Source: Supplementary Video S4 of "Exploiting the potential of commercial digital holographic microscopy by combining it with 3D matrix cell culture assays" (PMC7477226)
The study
The authors test whether a commercial digital holographic microscope and its built-in analysis software can be used on cultured cells in Matrigel, a gel-like extracellular matrix, including in wound assays.

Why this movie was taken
It is the 2D view of the classical wound assay, run in parallel with a version in which the gap is covered by 50% Matrigel. U2OS cells, mixed with 1% Matrigel, were grown overnight in a two-chambered silicone insert; removing it left a cell-free gap between two cell patches. Here the gap has no gel layer; the medium contains 0.2% Matrigel. Imaging is label-free, so there are no fluorescent markers: colour gives optical thickness calculated from the phase shift of laser light, from black/cyan (thin) through yellow to white (thick); the printed bar runs 0 to 22 µm. Single panel, 20× objective, one image every 15 min for about 26 h; no clock is printed.

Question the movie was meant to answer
How do the cells bordering an uncovered gap behave over time, and what happens to the gap and to cell shape and contacts?

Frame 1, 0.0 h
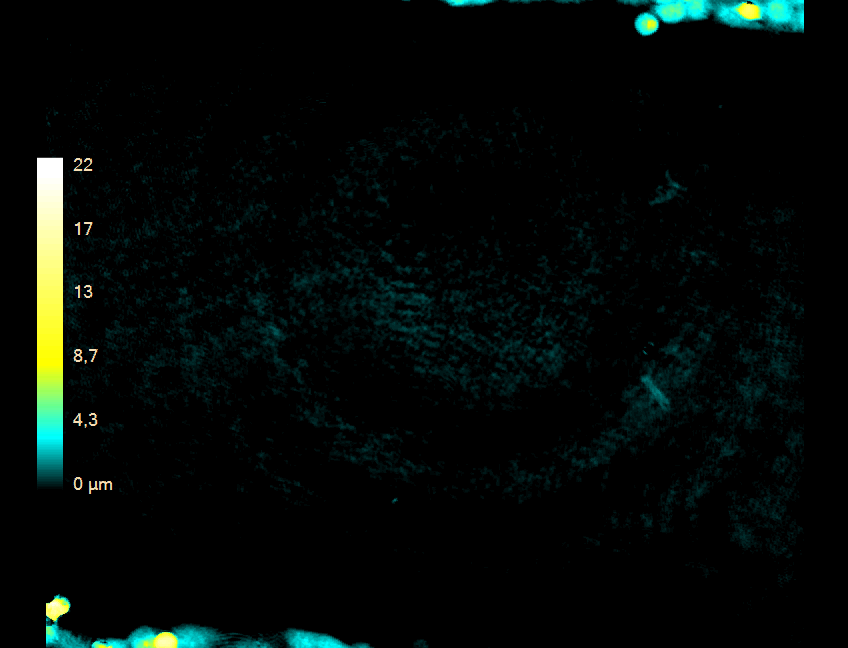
Two patches of U2OS cells, a human osteosarcoma line, face each other across bare substrate, and the experiment asks how their border cells use that freedom. Because a silicone insert kept the gap empty, its removal should injure few cells; the main cue is probably lost confinement on one side rather than wound damage. In other work, such border cells polarise toward free space: Rac and Arp2/3-driven actin assembly pushes out a lamellipodium, integrins grip matrix proteins such as the laminin and collagen IV in Matrigel, and myosin II pulls the rear forward. U2OS cells are mesenchymal-like with fairly weak junctions, so they may advance as a loose sheet or break away singly; division could also help fill the gap.

At this moment migration has not visibly begun. Only the fringes of the two patches enter the field, and their cells lie flat, mostly a few micrometres in optical thickness, packed side by side along margins still roughly following the insert wall. A few rounded, much thicker cells sit at these edges; they may be weakly attached, mitotic or dying, which one frame cannot settle. No cell occupies the gap, where the faint texture is most likely phase background rather than thin protrusions.

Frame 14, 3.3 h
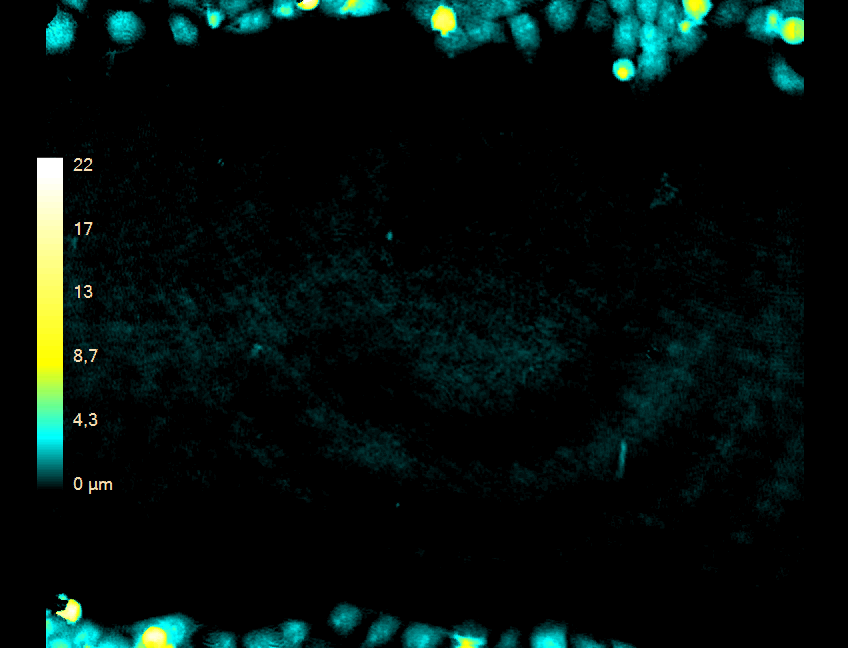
The border cells of both patches have begun to migrate into the free space, and the upper patch is clearly ahead. Little changes in the first hour. The upper margin gains cells from about 1.5 h, whereas the lower one gains little until after about 2.5 h; fixed specks in the gap hold position, so this is not stage drift. The delay probably covers re-polarisation: building lamellipodia and new integrin adhesions facing the gap.

The advance is uneven and loose. A clump leads on the upper side, near one almost detached cell, while dark spaces separate many neighbours in both fronts. This fits weak junctions and self-driven cells better than a tightly coupled sheet. Some contacts may persist through lamellae too thin to register here, which would also hide the protrusions doing the pulling.

The rounded cell at the upper edge stays round throughout and shifts forward beside the clump. Three hours is long for an ordinary mitosis, so it is probably loosely attached and carried along. No division is evident, so migration explains the early gain.

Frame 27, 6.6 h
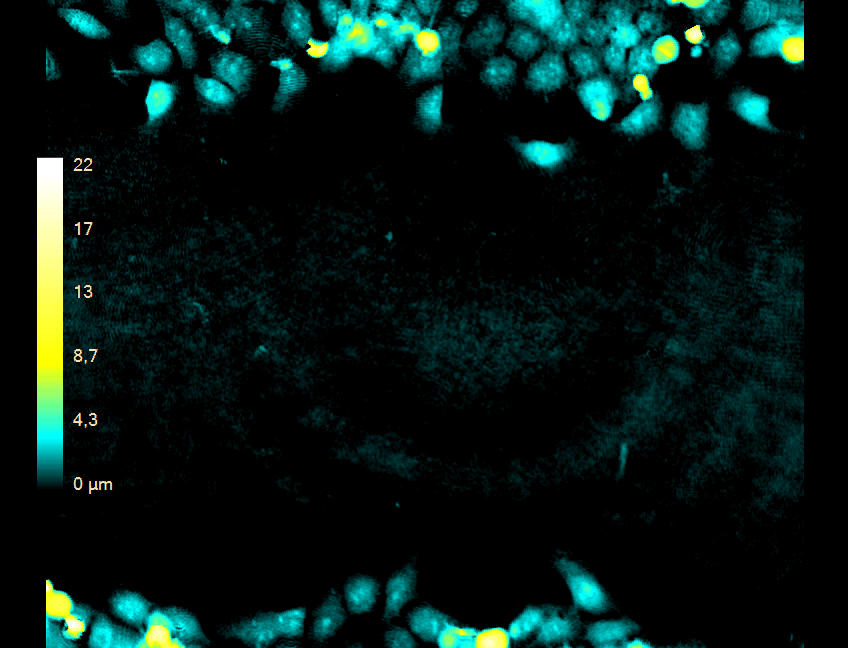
The upper patch is now feeding cells steadily into the gap, and individual cells crawl ahead of it, which supports the loose, self-driven advance. One upper border cell leaves its neighbours by about 4.3 h and leads by more than a cell length at 6.6 h. On the way it goes from elongated with a tail to compact, then spreads again, as expected if protrusion and adhesion alternate with myosin-driven rear retraction.

The lower front gains less. Its leading cell advances until about 5.6 h, then slides sideways while tapering toward the gap. That taper may be a stretched, still-adherent tail rather than a leading edge, so leaving the patch probably does not guarantee a persistent direction.

The rounded cell beside the upper clump breaks up at 3.6 h, leaving a small thick body that rides on a neighbour already spread there, so it probably died rather than attached. Another thick round cell farther back turns lobed from about 4.3 h, perhaps also dying, although phase errors can mimic fragments. A different upper cell is round by 6.4 h and shows a dense bar at 6.6 h, as chromosomes aligned at metaphase would; it has not divided yet.

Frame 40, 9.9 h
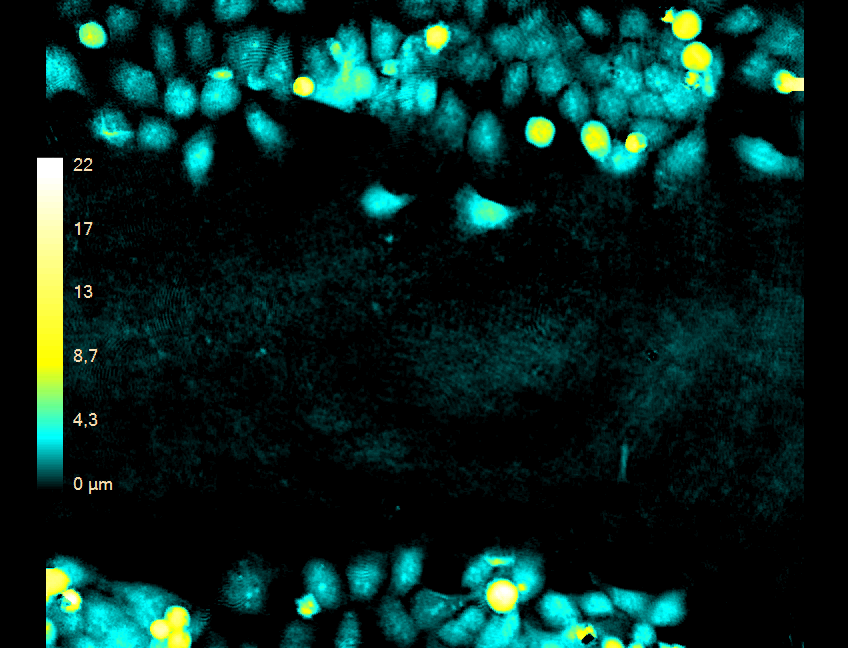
Division now adds cells to both fronts while migration still does most of the gap closing. One upper border cell rounds up at 7.6 h, is a round pair at 8.2 h and re-spreads as two flat cells by 8.9 h. Behind the margin, two more rounded cells divide by 8.4 and 8.7 h; the first had carried a dense bar, probably chromosomes aligned at metaphase, since 6.6 h, so its mitosis was slow. A deeper cell with a similar bar at 8.2 h is still round and undivided at 9.9 h. Mitotic cells typically loosen adhesions and stiffen their cortex, then rebuild both to crawl again.

The tapered lower cell rounds up abruptly at 7.6 h, is a pair at 8.7 h, and its daughters lie flat side by side by 9.2 h. It was still spread at 7.4 h, so its earlier loss of headway probably was not mitotic retraction.

The upper leader stalls until 8.2 h, then advances again. A second cell joins it, trailing a thin tether until 8.2 h; the tether is gone by 8.9 h, consistent with myosin-driven rear retraction and weak junctions.

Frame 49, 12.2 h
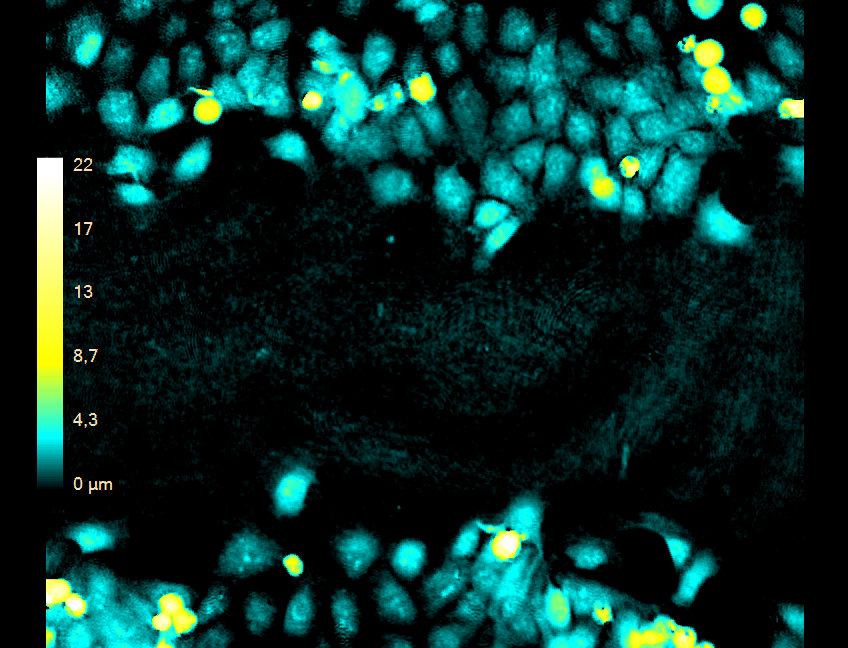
Mitosis now comes in a burst along the upper front, briefly halting individual migrants while the sheet behind catches up. The lead cell rounds up between 10.2 and 10.7 h, divides by 11.5 h, and by 12.2 h its daughters have flattened, one elongating into the gap. At least three border cells farther back also divide between 10.2 and 11.5 h, and most daughters re-spread within about an hour. Rounding probably reflects focal-adhesion loss and cortical myosin tension; regained integrin grip then lets daughters crawl. Free space may favour division, but chance clustering is possible.

The second upper scout barely advances and the patch reaches it, so separation here is reversible.

The lower front now advances too. One border cell stretches gapward at 11.5–11.7 h and is free and compact by 12.2 h, consistent with protrusion followed by rear release. Nearby, a cell cluster advances with its persistently round, thick cell, which again looks like a passenger rather than a mitotic cell.

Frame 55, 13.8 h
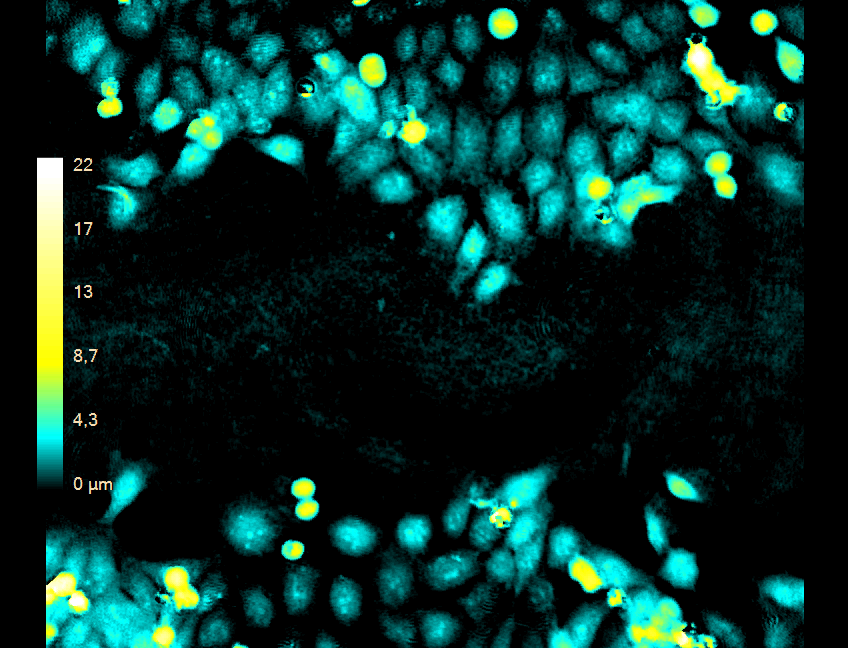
Border cells keep trading ground for division, and the clearest case is the upper scout on the flank. It stays spread until 13.0 h, then within about 15 min becomes a round cell pulled back over a cell width toward the patch, and is a pair by 13.8 h. Its rear adhesions probably outlasted those at the front, so cortical contraction drew the body backward. A neighbouring border cell rounds up at 12.7–13.0 h, splits by 13.5 h and is already spreading at 13.8 h. In the lower front, the free cell rounds at 13.3 h and becomes a pair by 13.8 h, so division is not confined to the upper patch.

Migration still makes the headway. One daughter of the earlier upper lead cell elongates gapward, then separates from its sister; lower border cells also extend forward.

The lower "passenger" shrinks into speckled fragments, as does a round body in the upper front. Dying cells now seem more likely than merely loose ones, although phase errors can mimic fragmentation.

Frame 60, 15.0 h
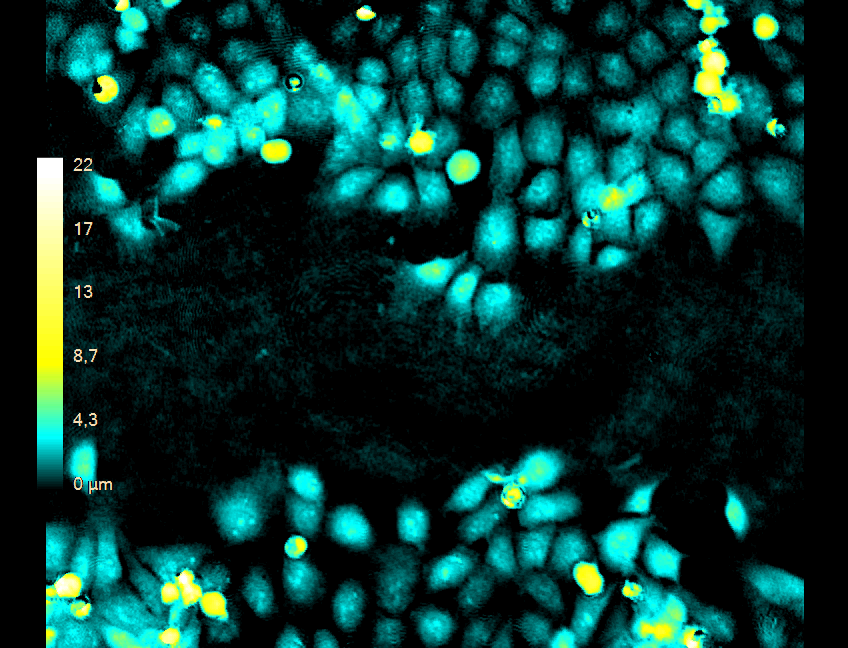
Separation at the front and division behind it now happen side by side. Three cells at the upper centre draw into a row, while dark substrate opens behind part of it. The laterally spreading cell has a concave rear, consistent with tension between remaining adhesions. From about 14.0 h, faint fringes extend gapward from the trio, probably thin lamellae; actin polymerisation there would drive the advance, and myosin would pull the rears free.

The pair on the upper flank re-spreads by 14.0 h, and one cell there, probably a daughter, tapers into the gap by 15.0 h. The lower pair also flattens by 14.0 h, so adhesion returns quickly after division. Two more upper cells round up: one by 14.5 h, and another only between 14.8 and 15.0 h, leaving bare space around it, as mitotic retraction would.

The lower cluster edges forward, carrying its speckled body, which fits attached debris. Other lower scouts drift sideways, one slightly backward, so free space alone does not ensure directed migration.

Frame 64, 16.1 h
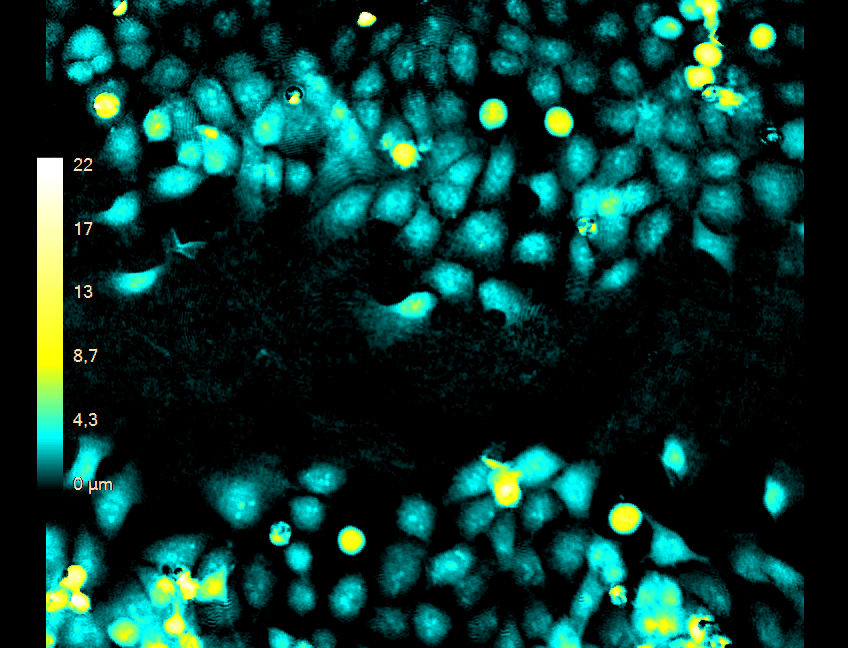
The upper trio is pulling apart because each cell now follows its own protrusion. The middle cell draws back from the gap by 15.5 h, opening bare substrate between its neighbours, probably because its front adhesions failed. One flank cell meanwhile extends a broad, fan-shaped lamella and leads at 16.1 h, consistent with Rac-driven actin assembly in front and myosin contraction behind. Elsewhere, a scout on the upper flank and one from the lower front also move well into the gap, so separation still drives the advance on both sides.

Division refills the ranks quickly. The large round upper cell elongates at 15.3 h, splits by 15.5 h and has flat daughters by 15.8 h; a second upper cell divides by 15.3 h. A lower cell rounds at 15.3 h and is a pair by 15.8 h. Further cells round up in both patches, including deeper in the upper one, which weakens the idea that free space triggers division.

The lower cluster's speckled passenger again reads as uniformly thick, so its earlier "fragmentation" was probably partly phase error and its death is less certain.

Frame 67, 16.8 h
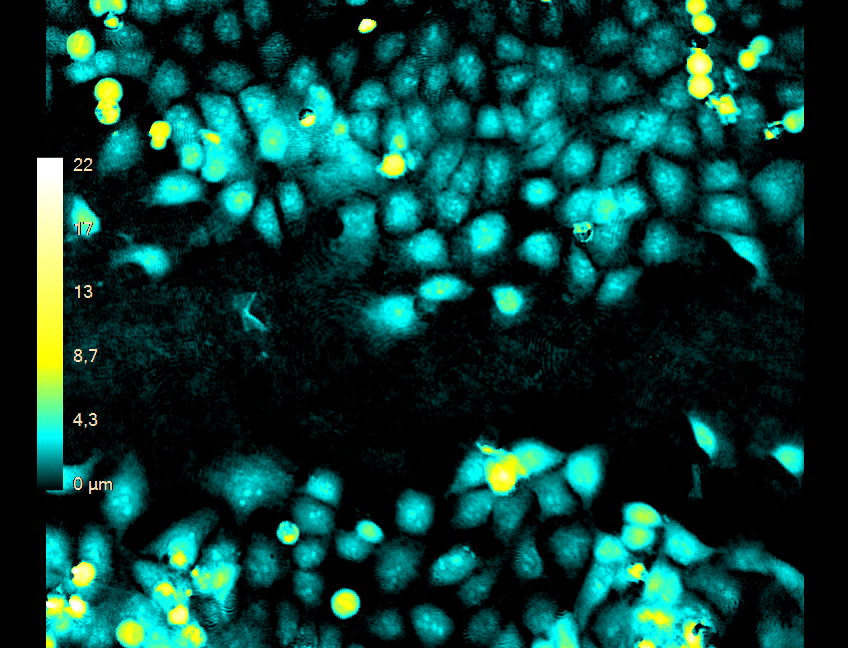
Division dominates this interval. At least five round cells become pairs, three in the upper patch and two in the lower, several of them away from the margin. The pairs that form by 16.3–16.6 h are mostly flattening at 16.8 h, so integrin adhesion returns quickly. Among roughly 150 cells, a cycle of about a day would give three or four divisions in this time, so five is compatible with ordinary asynchronous proliferation and does not require a response to free space.

The upper leaders gain little. The fan-shaped cell keeps its lamella until 16.6 h, then draws its body sideways into it and is compact by 16.8 h, as expected when myosin contraction catches up with protrusion. The other two cells of the trio reconnect by 16.3 h and part again by 16.8 h, showing contacts here are transient. The upper flank scout turns slightly back.

Behind them, an upper border cell spreads a broad lamella gapward. A lower scout advances farther, leaving behind a thin rod. The rod lay on the bare substrate before any cell came near and began to turn when this scout arrived at 15.0 h, so it is probably a matrix strand or debris that the cell swept along, not a shed piece of cell.

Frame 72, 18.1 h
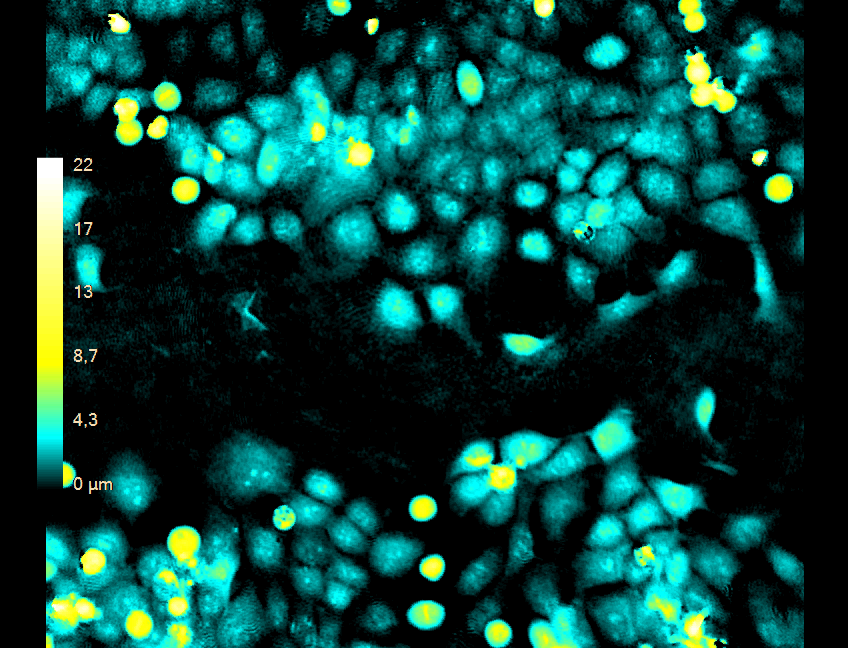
The scouts now alternate clearly between extending a front and hauling the body after it. A lower scout spreads a faint gapward fan at 17.6 h and its compact body has moved up by 17.8 h, as expected if Rac-driven actin assembly and new integrin grip precede myosin-driven rear release. The thin rod behind it keeps rotating and shifting gapward; since it is probably a matrix strand or debris picked up from the substrate, its motion suggests it is still tethered to the cell's rear and dragged by its traction.

In the upper trio, the third cell bends into a crescent with a concave rear by 17.3 h, then overtakes the stationary pair. Nearby upper border cells stretch but stay linked around a bare hole, and a lower leader advances with a neighbour elongating behind it, so some contacts do carry load.

Division continues on both sides: one upper cell is round at 17.3 h, paired by 17.8 h and flattening by 18.1 h. By then several lower cells are round, one with a dense bar that suggests aligned chromosomes.

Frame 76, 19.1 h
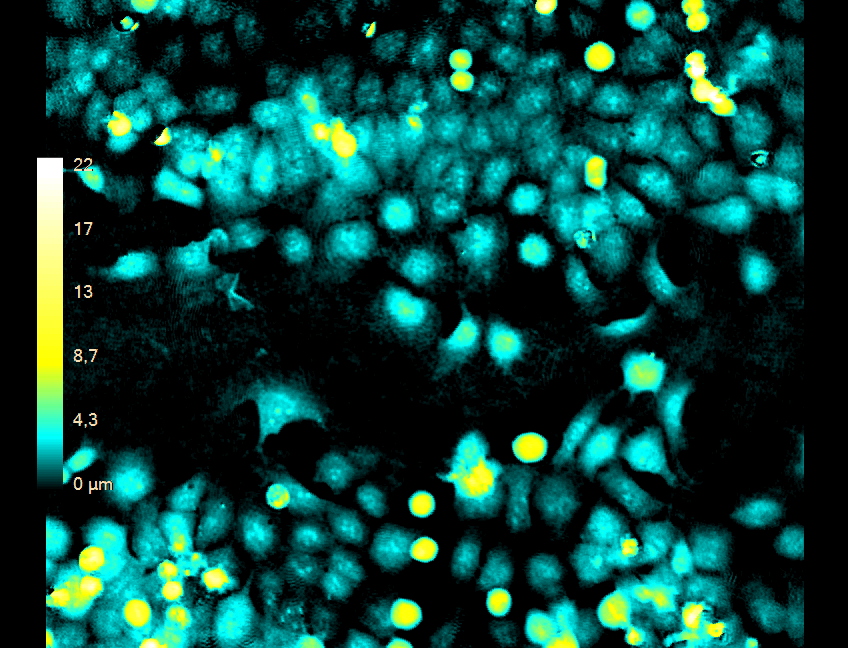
The gap is nearly bridged on one side, because a lower leader crawls until less than a cell length of bare substrate separates it from an upper border cell; no contact is visible yet. This leader pulls free of its neighbour by 18.4 h, while the lower scout drifts sideways beside it. Another lower cell spreads a broad fan gapward, mainly after 18.6 h, leaving a concave rear, consistent with actin-driven protrusion pulling against remaining rear adhesions. In the upper trio, the cell behind stretches forward, trails a thin tail at 18.9 h and draws level with the former leader, which turns and gains little.

Mitosis continues alongside: one upper cell rounds by 18.4 h and is elongating, probably dividing, at 19.1 h, and other pairs form and flatten. A lower border cell rounds up and loses its links.

One round lower cell becomes lobed at 18.6 h and a row of beads at 18.9 h, yet a single round body is there at 19.1 h. Violent blebbing, perhaps early apoptosis, is likely, though phase errors may exaggerate the breakup.

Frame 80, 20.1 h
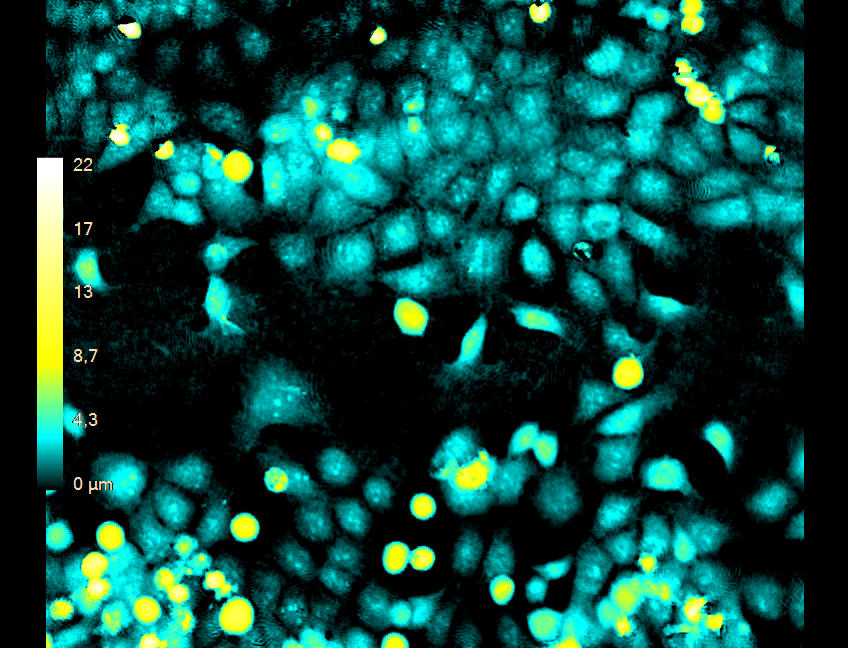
The gap is almost bridged on one side when mitosis interrupts the approach. An upper border cell draws into near-contact with the lower leader by 19.6 h; the leader, still spread then, is round and much thicker by 19.9 h. Pre-mitotic adhesion loss and cortical myosin tension probably cause this, and the upper cell now extends a thin process beside it, though a stable contact cannot be confirmed. Two followers have closed up behind the leader, but another pulls free by 19.6 h and drifts sideways and back, so links among them remain weak.

The fan-shaped lower cell releases its rear arms by 19.6 h, then flattens slightly farther into the gap, as expected when rear adhesions fail under myosin tension. An upper scout also advances, reaching a fixed speck. One trio member draws back and elongates sideways; another rounds by 20.1 h.

The lower border cell that rounded earlier was mitotic: its daughters appear at 19.6 h and are already flattening. More divisions occur in both patches.

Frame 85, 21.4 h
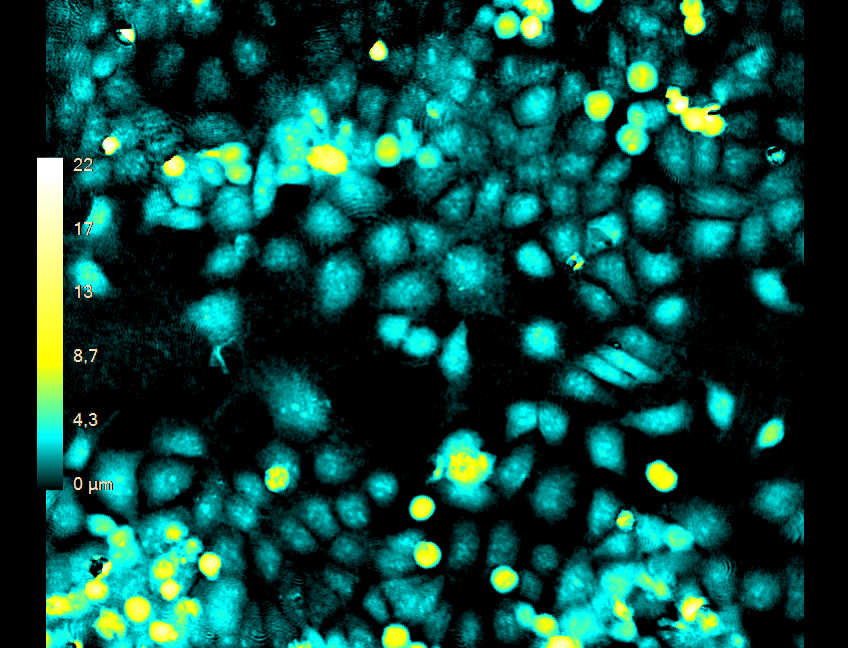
The two patches now form a loose bridge at one place, and division helps build it. The rounded lower leader was indeed mitotic: it is a pair by 20.4 h, and by 20.6 h its daughters are flattening between an upper border cell and the lower followers. By 21.4 h the daughters lie stretched side by side with little bare substrate on either side. They hold this position, as contact inhibition of locomotion would predict, although crowding could do the same and phase cannot show junctions. A neighbouring lower cell sends a long curved process toward the upper front from 20.6 h, but it is gone by 21.4 h, so such contacts remain reversible.

The round trio member also divides by 20.6 h; its daughters re-spread and stay beside the third cell. A lower scout tapers, rounds by 20.9 h and is elongating at 21.4 h, probably in anaphase. Several upper leaders compact slightly farther forward, but the gap stays open elsewhere, and the fan-shaped cell mostly drifts sideways.

